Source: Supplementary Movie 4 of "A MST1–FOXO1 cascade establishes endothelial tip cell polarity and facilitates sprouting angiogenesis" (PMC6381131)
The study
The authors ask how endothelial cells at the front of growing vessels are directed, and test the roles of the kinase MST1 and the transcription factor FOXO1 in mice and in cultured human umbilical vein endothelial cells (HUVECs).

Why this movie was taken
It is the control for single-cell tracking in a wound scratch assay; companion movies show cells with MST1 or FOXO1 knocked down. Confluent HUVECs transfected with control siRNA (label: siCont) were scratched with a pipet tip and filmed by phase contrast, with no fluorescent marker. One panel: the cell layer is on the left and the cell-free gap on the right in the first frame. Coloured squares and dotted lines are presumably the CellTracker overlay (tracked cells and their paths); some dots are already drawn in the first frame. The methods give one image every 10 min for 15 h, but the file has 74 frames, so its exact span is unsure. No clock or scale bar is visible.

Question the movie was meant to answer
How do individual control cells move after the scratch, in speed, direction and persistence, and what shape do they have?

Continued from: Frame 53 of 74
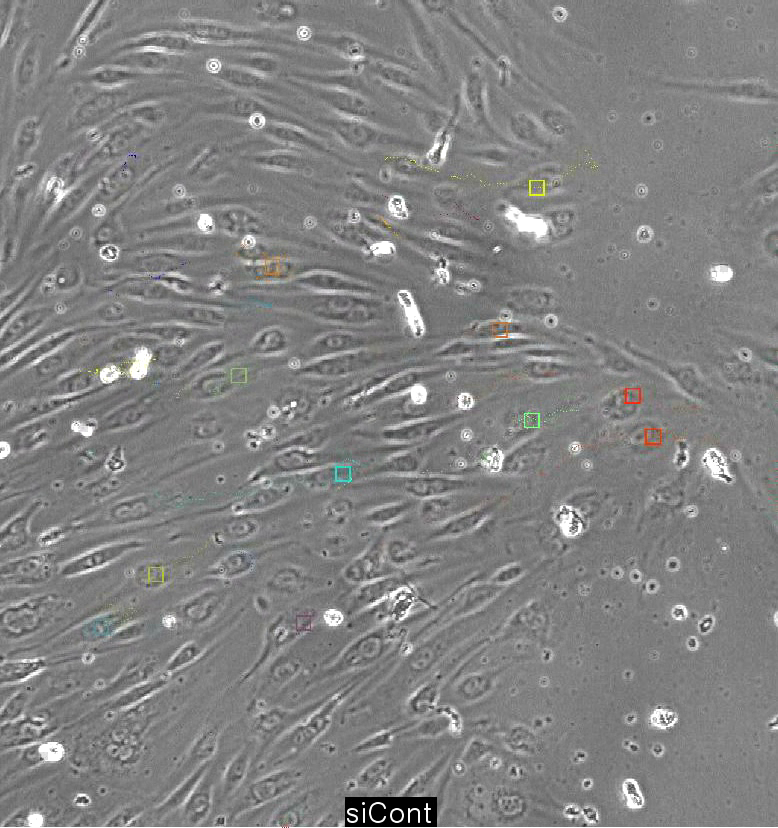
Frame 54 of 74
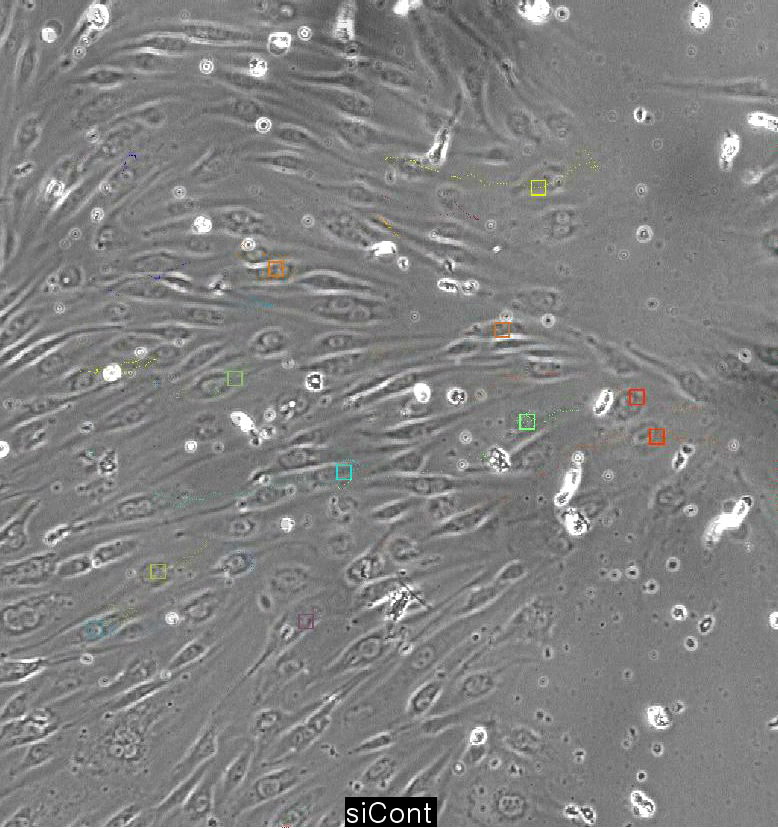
The control front is creeping forward, and the lower leader's burst is ending. It advances only slightly, and the upper leader now matches or just exceeds it, each by a small fraction of a nucleus length. The uppermost front cell barely moves. The cell at the upper-middle point keeps its earlier steady pace, its body sliding slightly farther than either leader, so the slowdown belongs to individual cells rather than the whole margin. For the lower leader, a pause after rounds of contraction, with adhesions still holding, would fit, although one interval is too short to separate a pause from small marker-placement error.

The follower slips back about as far as the leaders advance, widening their separation. That further weakens the idea that a cell ahead pulls it along. Deeper spindles remain mixed: two advance, one obliquely, while two slide backward, so alignment still sets an axis better than a direction.

A floating body has left the upper margin, exposing a spread, intact cell beneath it. The two wound edges still show no clear contact.

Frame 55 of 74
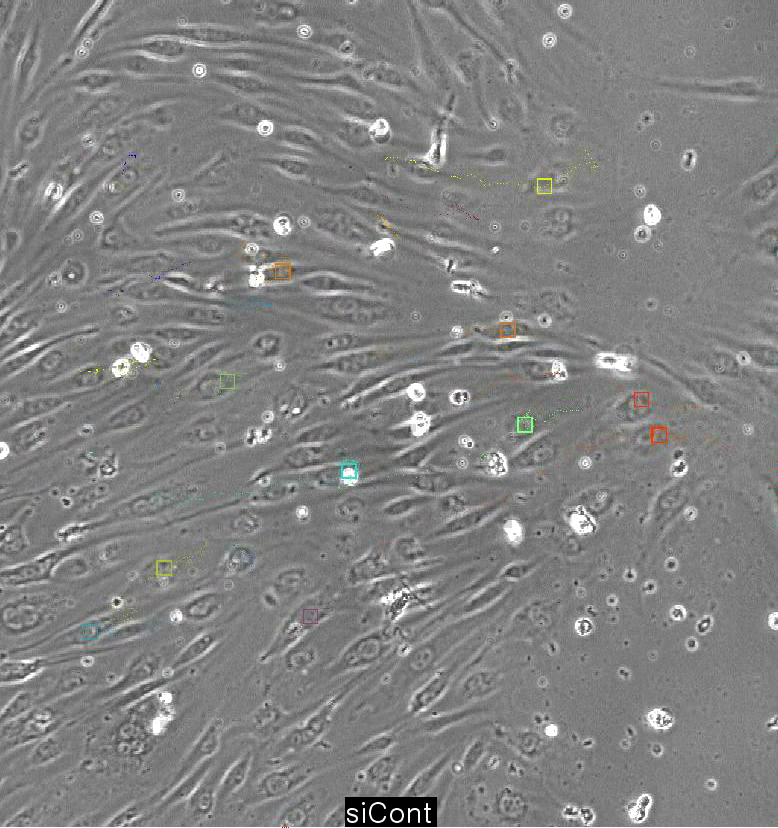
The control front keeps creeping at an almost unchanged rate. This step probably covers two recording intervals, and over that time the leaders and the uppermost front cell each gain only a small fraction of a cell length. The upper leader slightly outpaces the lower one, and the follower slips back again. At the upper-middle point, the front cell's body continues to slide into the gap, farther than any tracked front cell, fitting sustained myosin-driven pulling toward an anchored front.

Near the lower flank, a spindle at the purple-marked track loses about half of its long, thin tail and becomes shorter and fuller, while the marker edges obliquely forward, away from that tail. This is the clearest sign so far of rear release: trailing adhesions probably gave way and contraction drew the tail in. The marker's small gain suggests that tail recoil need not immediately carry the body far.

Other deep cells still split between advance and backward sliding. Far-edge cells have slid farther inward, and the pointed tip now nears one of them, but contact is not clear.

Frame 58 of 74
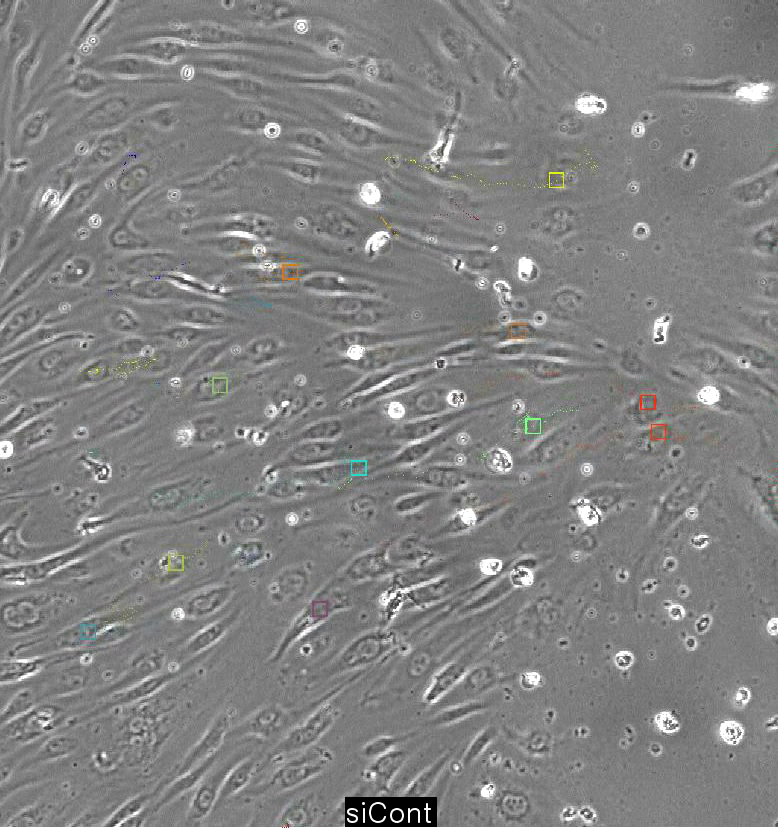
The two wound fronts begin to slide past each other at the upper-middle point. Its front cell carries its body farther into the gap, while a granular far-edge cell moves inward beside it, until their bodies lie less than about two nucleus lengths apart. A rounder body behind, uncovered as a floating body departs, is a second cell of the near front. Whether the opposed cells touch remains unresolved.

Elsewhere the lower leader stalls and drifts sideways toward the upper one, perhaps because its forward adhesions are turning over or its neighbour obstructs it. The upper leader gains a little, the follower somewhat more, mostly in the last step, and the uppermost front cell glides farthest. Below them, the broad untracked cell advances and elongates obliquely, repolarizing rather than staying spread.

The spindle that lost half of its tail first draws in the rest as its body moves obliquely forward, which strengthens the rear-release reading; by the last frame a thin tail trails behind it again. Deeper cells still split: two advance about as fast as the front, while another slides steadily backward.

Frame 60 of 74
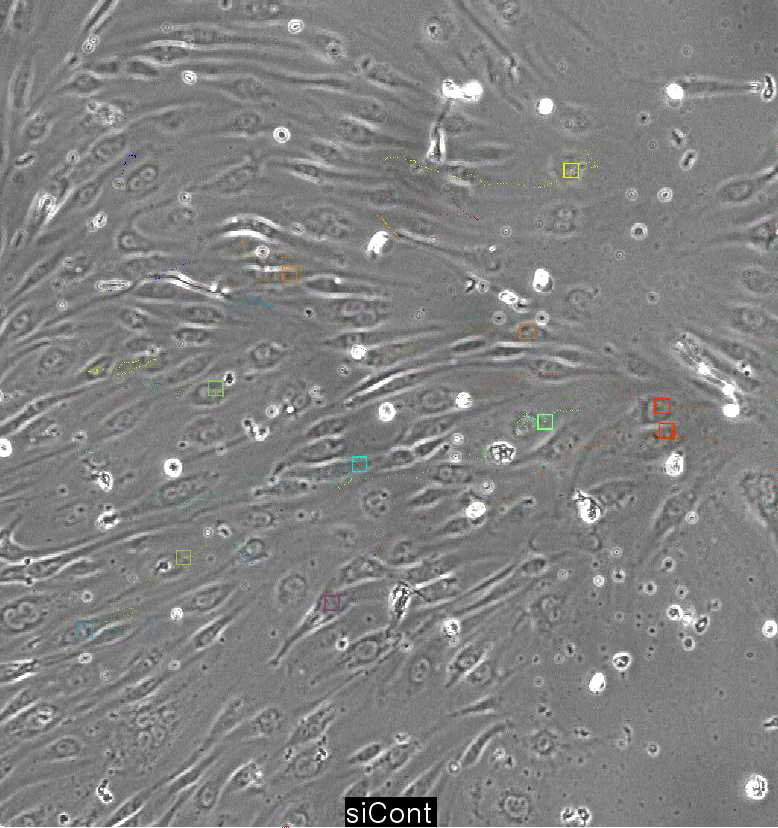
Both wound fronts keep migrating into the remaining gap. Two cells of the opposite edge move inward about as far as the fastest tracked front cells. The upper leader almost draws level with the restarted lower one, and the uppermost front cell curves obliquely as it glides. The follower keeps pace with the leaders, all of its gain coming early, so traction is not confined to the margin. The larger first step probably spans two recording intervals, so the lower leader moves evenly and the other front cells slow only moderately.

Near the lower flank, the spindle that had lost its tail carries its body obliquely forward while its rear tip stays put, stretching the new tail. Trailing adhesions are probably holding against myosin-driven pull, so rear release has given way to rear anchorage.

Other deep cells still differ: one advances, one slips back slightly and several barely move. Bright bodies, probably floating, now cover the narrowest part of the gap, so contact remains unresolved.

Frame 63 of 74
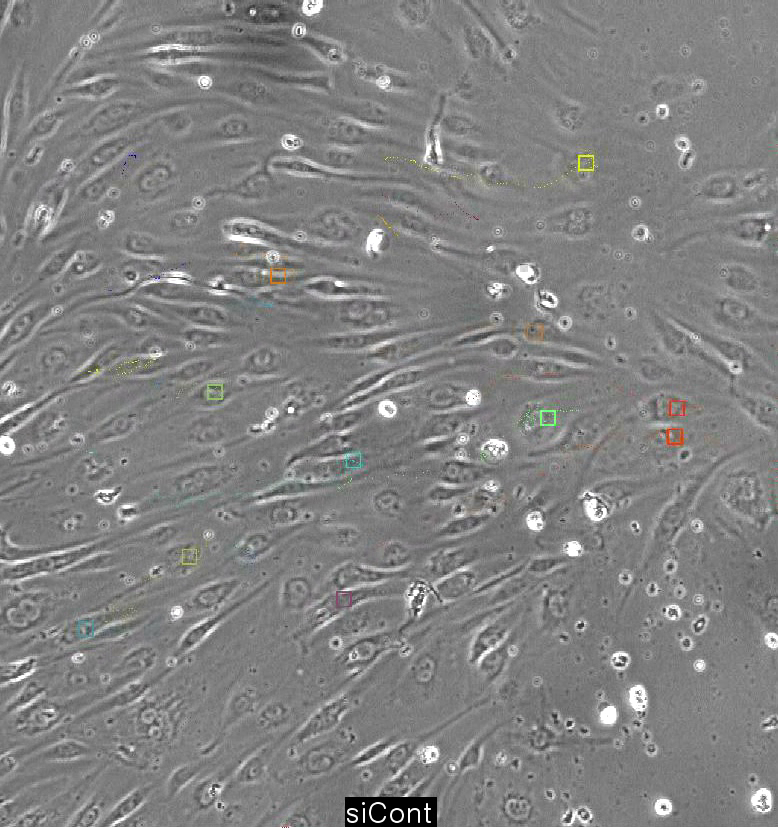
The two wound fronts are now closing the narrowest part of the gap. The bright body that hid this spot has left, so it was floating, and it exposes a far-edge spindle lying against or very near the cells of the upper-middle point. Contact now looks likely, but phase contrast cannot show whether junctions have formed. Other far-edge cells move inward about as far as the fastest tracked front cells.

The upper leader passes the lower one, which veers sideways away from it, while the uppermost front cell keeps gliding obliquely and the follower gains less. Below them, the untracked spindle lengthens at both ends and sends a process toward an approaching far-edge cell, as if protrusion outruns rear release.

Near the lower flank, the stretched tail shortens, mostly late, as its cell body advances: trailing adhesions probably held, then gave way, supporting cyclic rear release. Deeper, two spindles slide backward and others hardly move, even as the front closes.

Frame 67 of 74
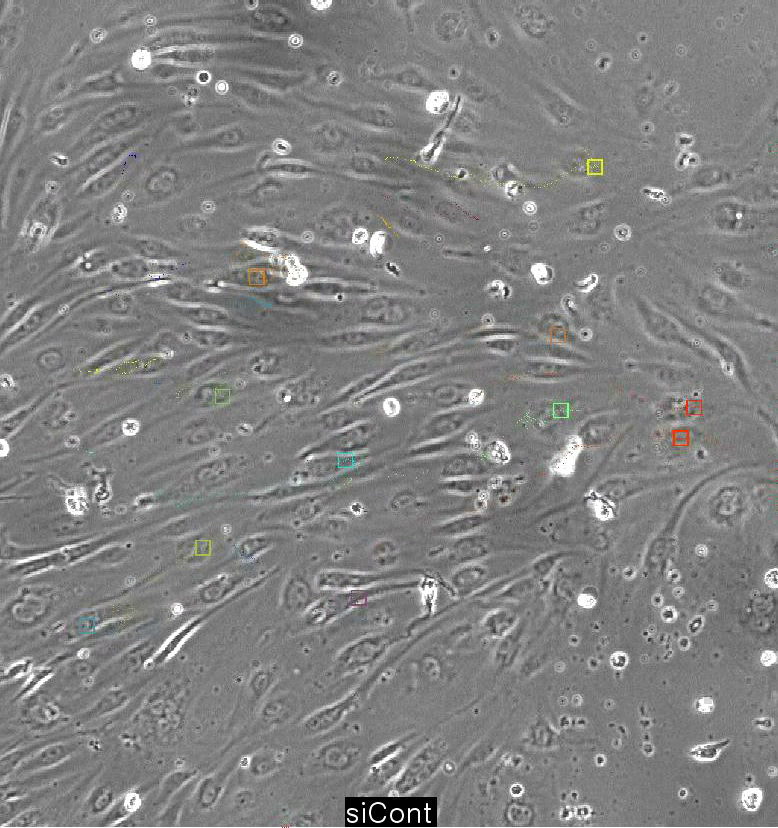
The wound fronts keep closing in, with uneven effort across the near sheet. A tracked cell at the upper-middle point gains most, at a steady rate once the probably doubled last interval is allowed for. The upper leader also advances steadily, about three times as far as the nearly stalled lower one, while the follower moves at an intermediate rate. Far-edge cells also shift inward and crowd this narrow region; stable junctions remain unproven.

The untracked spindle below the leaders draws out a long, curved process beside the broad far-edge cell, but its nucleus slides the opposite way, mainly late, into its shortening lower end. At frame 63 I read this as forward protrusion outrunning rear release; the upper process may instead be becoming a tail. Contact-induced repolarization is possible, but touching is not clear.

Deeper, one spindle slides backward almost as far as the fastest front cell advances, while two near the lower flank move forward. Even late in closure, a cell's direction is not simply imposed by the wound.

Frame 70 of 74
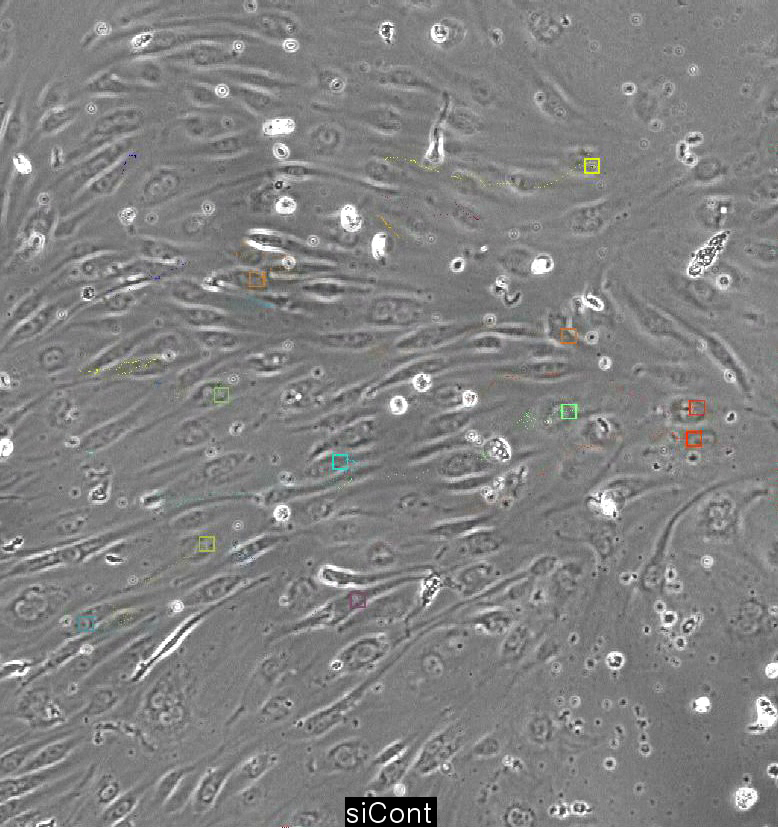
The control front swaps its lead again as the lower leader restarts. It creeps at first and then makes most of its gain in the last step, advancing between two and three times as far as the upper leader and nearly drawing level. That fits renewed rear release and contraction, and shows its long stall was reversible. The tracked cell at the upper-middle point advances almost as far, but over more of the interval, and the follower moves somewhat less.

The uppermost front cell stops and edges slightly back, ending its long glide. The persistence I described at frame 51 therefore lasts long but is not permanent. Contact with far-edge cells could inhibit its protrusion, but the nearest far-edge cell body is still about a cell length away and touching by thin processes is not clear.

The untracked spindle's nucleus keeps sliding away from its long curved process, as the broad far-edge cell moves inward alongside, strengthening the view that this process is now a tail. Deeper, one spindle again slides steadily backward, one advances obliquely and most barely move.

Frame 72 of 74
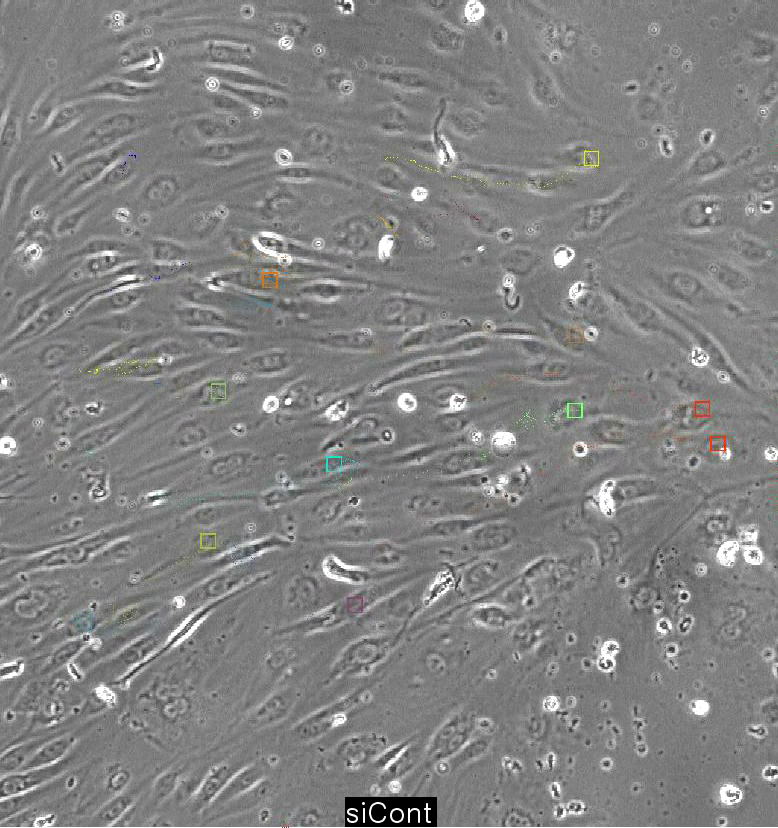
The control front is still driven by one cell at a time, and the lower leader's burst continues. It makes most of its gain in the first step, which probably spans two recording intervals, and then slows clearly, advancing about five times as far as the upper leader and retaking the lead. As in the earlier burst, movement spread over successive intervals fits several cycles of protrusion, anchorage and contraction. The uppermost front cell has stopped retreating and drifts along the wound, so it is turning rather than simply arrested, though the cause is unclear.

Below the leaders, the untracked spindle's nucleus keeps sliding away from its long process, which thins and straightens. This suggests a tail under tension, pulled from the body while its far end stays attached. A broad far-edge cell lower down moves inward roughly two-thirds as far as the lower leader.

The follower and the tracked upper-middle cell gain little. Deeper, one spindle advances, mostly early, while two slide back slightly, so mixed directions persist into late closure.

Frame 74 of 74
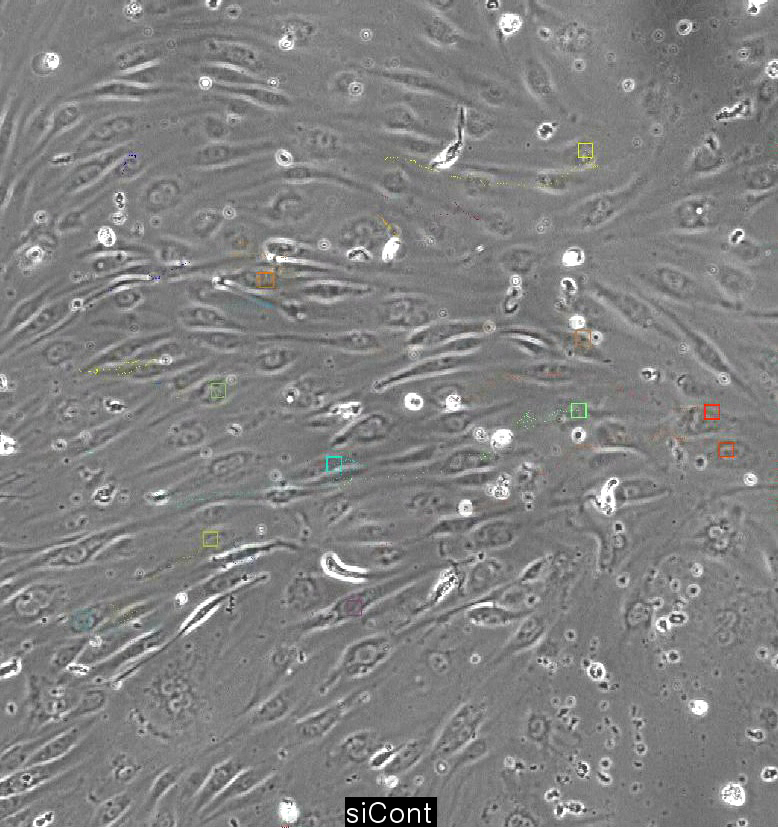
The control front now advances more evenly. The upper and lower leaders and the tracked upper-middle cell make small, steady, nearly equal gains, so the lower leader's burst has ended, while the follower moves about half as far or less. The uppermost front cell retreats obliquely from the gap, completing its turn away from the wound. Contact with far-edge cells is a possible cause, but is not resolved here.

Below the leaders, the untracked spindle's long process thins and then its near portion fades out as the nucleus moves farther away. This fits a stretched tail releasing or being drawn in, although flattening could also hide it. The nucleus moves less in the step when the tail is lost, so release gives no visible forward jump.

Most deep cells barely move, and one slips back slightly. The movie ends with the fronts meeting or nearly meeting at their narrowest point, but thin cells and open substrate remain lower down. Control cells therefore share a net forward bias at the front, with start-stop speeds, reversible shapes and individual reversals.

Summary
A scratch gives confluent endothelial cells a free edge. From other work, Rac-driven lamellipodia, integrin adhesions and myosin contraction then carry cells into the space, while VE-cadherin junctions couple leaders and followers (PMC8110786). This film shows only shape and motion. Every fourth step is about twice as large as the others, so the file probably omits about every fifth image; with 10-minute imaging its 74 frames then span about 15 h, matching the stated 15 h. Times below use that inference.

At frame 1 the sheet was confluent, and some edge cells were already spread. Bodies followed by frame 8 (about 1.5 h). By frame 29 (5.8 h) the lower leader had covered about half its final net distance, and a pointed group had formed in the upper middle. Leaders then alternated bursts and stalls. Thin cells from the opposite edge were visible by frame 47 (9.7 h) and moved inward from then on. Near and far cells lay side by side in the narrowest part by frames 57–63 (11.7–13 h), without resolved junctions, and the lower gap was still open at frame 74 (about 15 h). Deeper cells mixed advance, reversal and near-arrest throughout.

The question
The movie answers partly. Tracked front cells mostly moved toward the gap, and both leaders ended roughly two to four spindle lengths ahead (frames 1, 29, 51, 74). Speed was start-stop: the lower leader ran early (8–18), burst at 51–53, stalled at 58–67 and restarted at 70–72, although some apparent jumps only reflect skipped images. Front paths were straight, with net displacement 84–96% of path length for the two leaders, the follower and the uppermost cell; deeper cells ranged from about 25% to nearly 100%. Persistence was not permanent: the uppermost cell glided for hours and then turned (70–74), while one front cell retreated persistently (22–31). Shapes were mainly spindles, with broad, thin forms that could narrow again (39–47). Absolute speed is unavailable without a scale. Few cells were tracked, some tracks were lost, and the effects of MST1 or FOXO1 need the companion movies.

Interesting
First, aligned deep spindles slid both toward and away from the wound (frames 26, 43, 67). Alignment may set an axis while polarity sets direction. I am fairly sure of the motion, less of the cause. Golgi and VE-cadherin imaging on aligned micropatterns, with junctions blocked, could test it.

Second, one deep spindle near the lower flank travelled about as far, net, as the upper leader (frames 1–74), with its tail shortening, re-forming, stretching and shortening again (55–63). Distance from the edge need not limit migration, and rear release may pace it. I am fairly confident of the track, moderately of the mechanism. Paxillin imaging and traction microscopy with myosin inhibition could test it.

Third, near the opposing front, an untracked spindle's nucleus moved away from its long process (67–74), and the uppermost cell turned back (70–74). This could be contact inhibition of locomotion, but I hold that weakly: contact was unresolved, the uppermost cell turned with the nearest far-edge cell body still about a cell length away, and the upper-middle front cell kept advancing alongside far-edge cells (57–63). Labelling the two fronts differently and comparing one-sided wounds would test it.

